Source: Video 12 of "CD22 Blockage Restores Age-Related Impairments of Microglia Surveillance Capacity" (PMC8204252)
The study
The authors film microglia, the brain's resident immune cells, by two-photon microscopy in acute mouse brain slices. They measure process movement, surveyed area and branching, and test whether an antibody that blocks the surface receptor CD22 affects them in adult and aged animals.

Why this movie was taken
It is the CD22-antibody example for adult mice (label "adult CD22"); a separate movie shows an isotype control antibody. The 300 µm slice comes from a male CX3CR1-GFP mouse, 7-8 months old, and was kept in 5 µg/ml CD22 antibody for at least 90 min before imaging. Microglia express GFP, shown in white on black. The methods describe imaging in hippocampal CA1, more than 80 µm deep, with one chosen microglia centred. Each frame is presumably a maximum projection of a stack about 60 µm deep; field about 130 µm wide. Single panel, 8 frames, printed clock 0 to 21 min (about 3 min apart). Scale bar 20 µm.

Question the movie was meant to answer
How do the processes of microglia from an adult mouse look and move over time after pre-treatment with the CD22 antibody?

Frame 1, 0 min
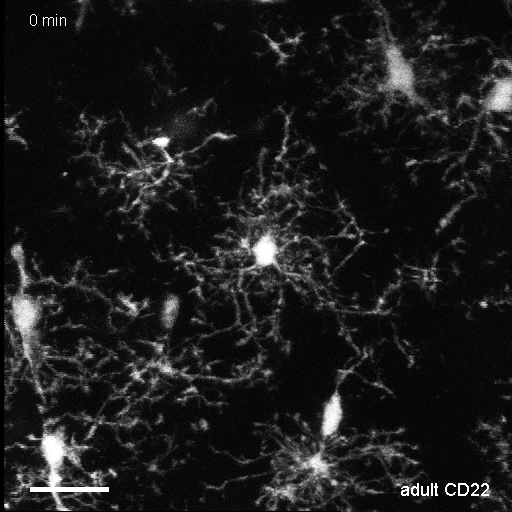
Microglia, the brain's resident immune cells, are filling this slice of adult hippocampus (CA1 by the methods) with a network of branched arbors. GFP driven from the CX3CR1 locus fills each cell's cytoplasm, so neurons, astrocytes and vessels occupy the dark spaces unseen. Other work shows that microglial somata mostly stay put while actin-driven processes extend and retract, sampling synapses and tissue fluid; local ATP draws them toward damage through P2Y12.

CD22 is a sialic-acid-binding receptor with inhibitory signalling motifs, known to restrain phagocytosis in aged microglia (PMC6563350). The experiment asks whether blocking it also alters surveillance. The antibody acted for at least 90 min before this frame, so the movie shows behaviour under blockade, not its onset.

At the start, the cells look ramified and surveillant. The central microglia has a compact soma, about 7 µm wide, with primary processes that branch repeatedly into fine twigs. Its neighbours hold largely adjoining territories, with arbors meeting near the lower left, although projection may exaggerate overlap. Several somata are elongated with stout polar processes, perhaps following vessels or fibres. No cell appears amoeboid, and no arbors converge on a common target, so I see no obvious injury response. Motility cannot be judged yet.

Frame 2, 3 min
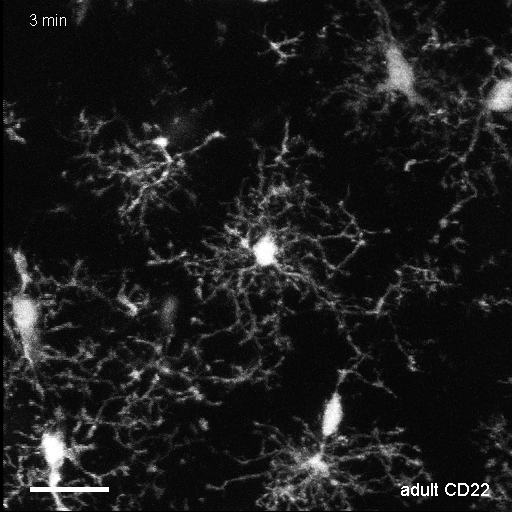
Under CD22 blockade, these microglia are still surveying: within 3 min their fine processes rearrange while the somata stay put. The central cell keeps its soma and main branches. Its upward process has lost its forked end and now stops 3-4 µm closer to the soma, while the shorter branch beside it has put out a slanting twig. The upper-left neighbour's long branch has shortened by about 3 µm and now ends in a compact bulb. That is roughly 1 µm/min, the speed reported for unstimulated microglia in spinal slices (PMC2857828), and probably reflects actin turnover at the tips.

Gains and losses occur side by side. At lower left, one isolated process has thickened and curled around a dark spot a few micrometres wide, perhaps contacting an unlabelled structure; one frame cannot show engulfment. The faint soma-like body nearby has dimmed, more likely from a slight depth shift than GFP loss. The end of the central cell's upward process also left a faint trace, so part of its loss may be optical. The tips share no common direction, which argues against a response to local damage. Whether blockade alters this motility needs the isotype control.

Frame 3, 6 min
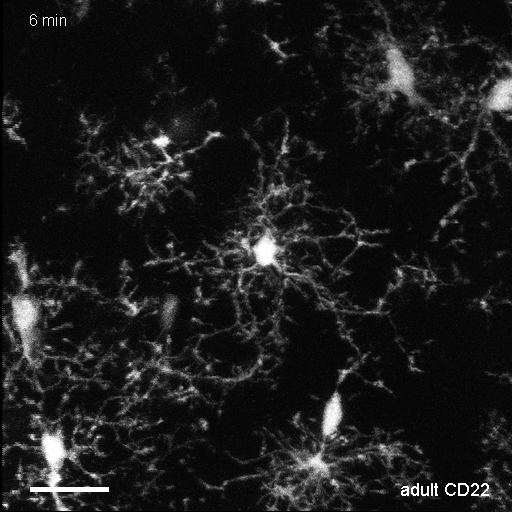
The microglia keep remodelling their fine processes under CD22 blockade while somata and primary branches hold position, so each cell resamples tissue within an existing territory. On the side of the central cell facing the upper-right neighbour, a new twig about 6 µm long has grown outward from a branch point, roughly 2 µm/min, while a short side twig nearby has gone. The slanting twig on its shorter upward branch has lengthened by about 3 µm. Meanwhile the isolated star-shaped process near the top has lost several arms, so gain and loss still run in parallel.

The process that had curled around a dark spot has opened into a thinner, branched tip. This favours a brief contact or chance shape over engulfment, although its target is unlabelled. The bulb on the upper-left neighbour's long branch has flattened and begun to fork, probably as actin reorganises at the tip. The faint soma is slightly brighter again, supporting a depth shift as the cause of its earlier dimming. No tips converge on a shared target.

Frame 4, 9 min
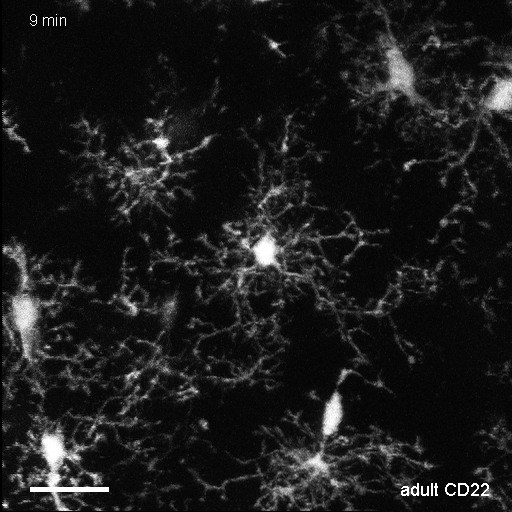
The microglia continue to survey under CD22 blockade, with turnover confined to fine branches while somata and main trunks stay anchored. Beside the central soma, on the side facing the upper-left neighbour, a stubby process now ends in a hook about 4 µm across. The cell's leftward branch has lost a side twig and its tip has bent. The upper-left neighbour's long branch has resolved its fork into a taper and shortened by about 2 µm, so that outgrowth was not stabilised.

The isolated lower-left process has extended its upper arm by roughly 3 µm and formed a small loop around a dark space. Its repeated reshaping suggests brief probing of unlabelled tissue, though engulfment cannot be tested here. Near the elongated lower soma, two processes that appeared to meet now have a gap between them, perhaps because a contact was withdrawn, although projection could have created the earlier overlap. The faint soma's renewed dimming again points to depth shifts. Tips still show no shared target.

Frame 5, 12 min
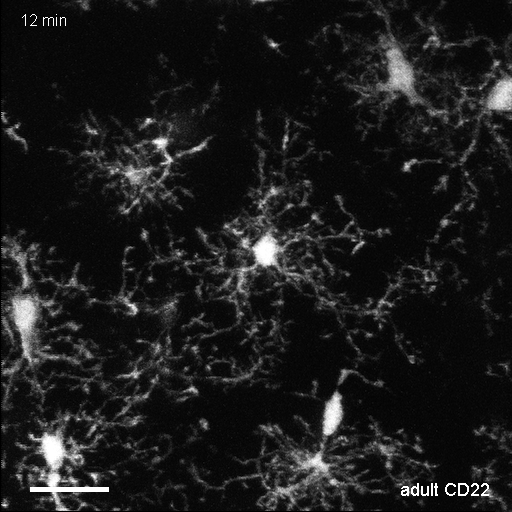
The microglia keep exchanging fine branches under CD22 blockade at an undiminished pace, while somata and main trunks stay put. On the central cell's upper-right arbor, one twig has advanced about 4 µm as its lower side branch shrank to a fragment, so sampling shifts within the same territory. The hook beside its soma has dissolved into fine twigs, so it was short-lived.

The loop on the lower-left process has opened, and a thin arm about 10 µm long now runs toward the central cell's leftward branch. That weakens the case for engulfment further. A faint strand also points toward the left neighbour, so my "isolated" label may only reflect dim links. Whether the cells touch is unresolved in projection.

The elongated lower cell's bent process has shortened by 2-3 µm. By contrast, the upper-left neighbour's long branch has barely changed, so turnover is uneven between branches. Tips still converge nowhere.

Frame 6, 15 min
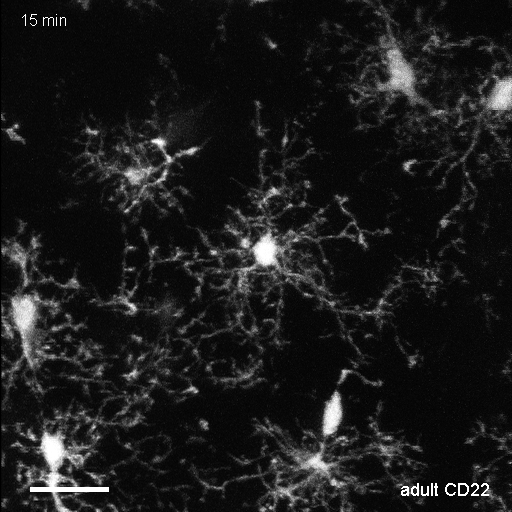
Surveillance continues under CD22 blockade, and neighbouring branches of one cell still behave differently, which points to local control of tip turnover. Of the central cell's two upward branches, one has lengthened by about 2-3 µm, while its partner has mainly dimmed toward the tip and shortened by no more than 1-2 µm. In its upper-right arbor, the detached fragment is again joined to the branch point, but only as a stub about 4 µm long. That side branch reached roughly 10 µm at the start, so it has truly been withdrawn.

The upper-left neighbour's long branch now has a blunt thickening about 3 µm short of its previous tip, with only a fine strand beyond. Cytoplasm has probably drawn back along a thin membrane tether, though a new filopodium is possible.

The lower-left process keeps its strand toward the central cell's branch for a second frame, and a faint extension of about 5 µm now points toward the upper-left neighbour. True contact remains unresolved. Somata and trunks hold position.

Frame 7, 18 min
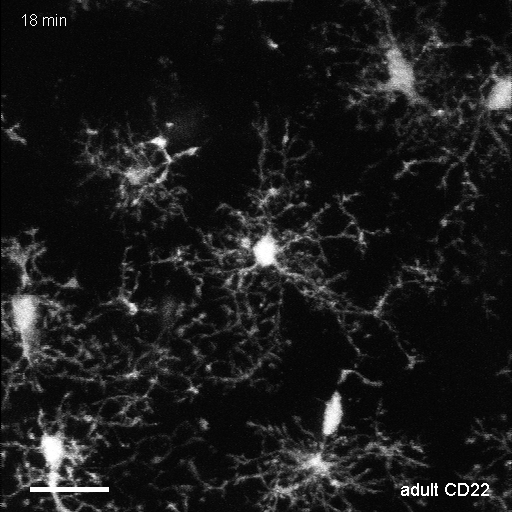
The microglia go on exploring under CD22 blockade, and several recent outgrowths are now being reversed, so this surveillance looks like repeated trial probing. The lower-left process has pulled back about 3 µm of the arm that ran toward the central cell's leftward branch, reopening a gap. Its strand toward the left neighbour has shortened by 3-4 µm, and its extension toward the upper-left neighbour has broken into faint traces, while its main upright arm still stands with short side twigs. If these were contacts, they lasted only minutes.

On the central cell's upward pair, the longer branch has shortened and forked near its tip. Its partner is brighter again but has barely changed length, so slight depth shifts may explain its flicker. The fine strand beyond the upper-left neighbour's blunt thickening has faded but can still be traced, so tether and filopodium remain open. Growth continues elsewhere: the lowest left-hand cell has raised two slender processes, about 6 and 10 µm above its soma, and the hooked tip below the upper-right cells has opened into a branched end. Somata remain fixed.

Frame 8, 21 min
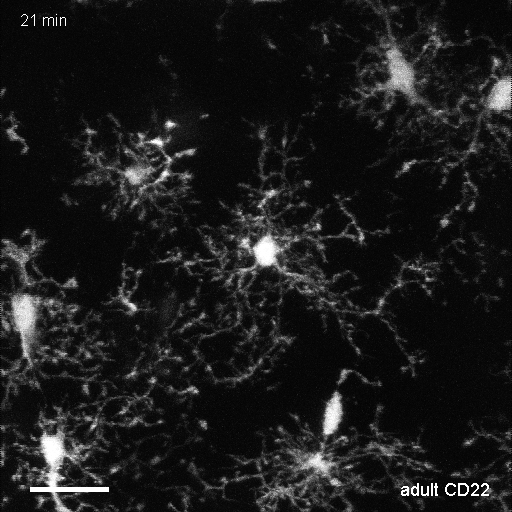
The microglia end the movie still surveying under CD22 blockade, with more trial branches withdrawn or reshaped. The lower-left process has pulled its upper arm back by about 4 µm, leaving only a very faint thread above, while its second arm keeps its length and ends in a bulb. The upper-left neighbour's long branch has now lost the strand beyond its blunt end, which favours a withdrawing tether. The lowest left-hand cell's two slender processes have given way to a shorter, branched tuft. The longer of the central cell's upward pair has shortened by about 3 µm and bears side twigs. The upper-left neighbour shows more fine twigs, but its centre has brightened by more than half since 0 min, probably as its cell body shifts into the imaged depth, so some twigs may only have come into view.

Over 21 min, somata and trunks stayed put, no cell became amoeboid and no tips converged. Blockade therefore neither froze these cells nor triggered a visible injury response. Other work finds CD22 upregulated with age, about threefold (PMC6563350), so adult microglia may offer the antibody little target. A subtler effect requires measurement against the isotype control.

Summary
Microglia survey the brain by extending and retracting fine processes, a motion other work ties to actin turnover, while their somata and main trunks stay anchored. In this slice, blocked for at least 90 min before 0 min, the cells began ramified and remained so to 21 min. Twigs commonly changed by 2-4 µm between frames, and the pace was steady: in each interval about 7-8% of the process area was new and 6% was lost.

One of the central cell's upward branches grew until 15 min and then fell back, while its partner lost most of its length in the first 3 min. A side branch in its upper-right arbor was withdrawn from about 10 µm to a 4 µm stub by 15 min. The lower-left process formed a loop at 9 min, reached toward the central cell at 12-15 min, then withdrew by 18-21 min, so any contacts were brief. The upper-left neighbour's long branch shortened between 0 and 15 min, then held roughly steady. No tips converged and no cell became amoeboid, so I saw no injury response.

A faint soma and the star-shaped process near the top both faded overall, while the centre of the upper-left neighbour brightened by more than half. Depth drift probably explains part of this, so some apparent gains and losses may be optical.

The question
After CD22 antibody pre-treatment, these adult microglia look highly branched and surveillant, and their fine processes move continually around fixed somata. The 0 and 21 min frames show the retained shape; 6, 12 and 15 min show twigs gained and lost in parallel. The movie answers the descriptive question clearly for the central cell, and less surely for cells near the limits of the stack.

By the same measure, the paper's single adult IgG and untreated example movies turn over similarly (6-9% gained and 5-7% lost per interval), whereas its cytochalasin B example falls to 1-2%. A gross change under blockade is therefore not seen. One field per condition, no pre-antibody baseline and no view of antibody binding cannot settle whether motility, surveyed area or branching changed slightly.

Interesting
1. The central cell's two upward branches diverged: from 0 to 15 min one gained roughly 12 µm while the other lost about 5 µm. Neighbouring branches might compete for actin or membrane, but most of the loss came in the first 3 min, before most of the gain, and some was probably optical. Confidence is low, from one pair. Test: correlate sister-branch lengths in 3D across many cells, with an actin reporter.

2. The upper-left neighbour's long branch lost about 10 µm by 21 min without visible recovery, while other twigs reversed within minutes. Some branches may enter sustained retraction. I am fairly sure of the shortening in projection, less of its cause, because this cell also seems to shift in depth. Test: track branches in z-stacks for longer, with a calcium reporter.

3. The elongated lower soma has few branches of its own and is joined by a thin link to a bushy hub about 12 µm away. It could be one cell with a displaced arbor, or two overlapping cells. The arrangement is stable; its identity is uncertain. Test: nuclear stain and single-cell dye filling.

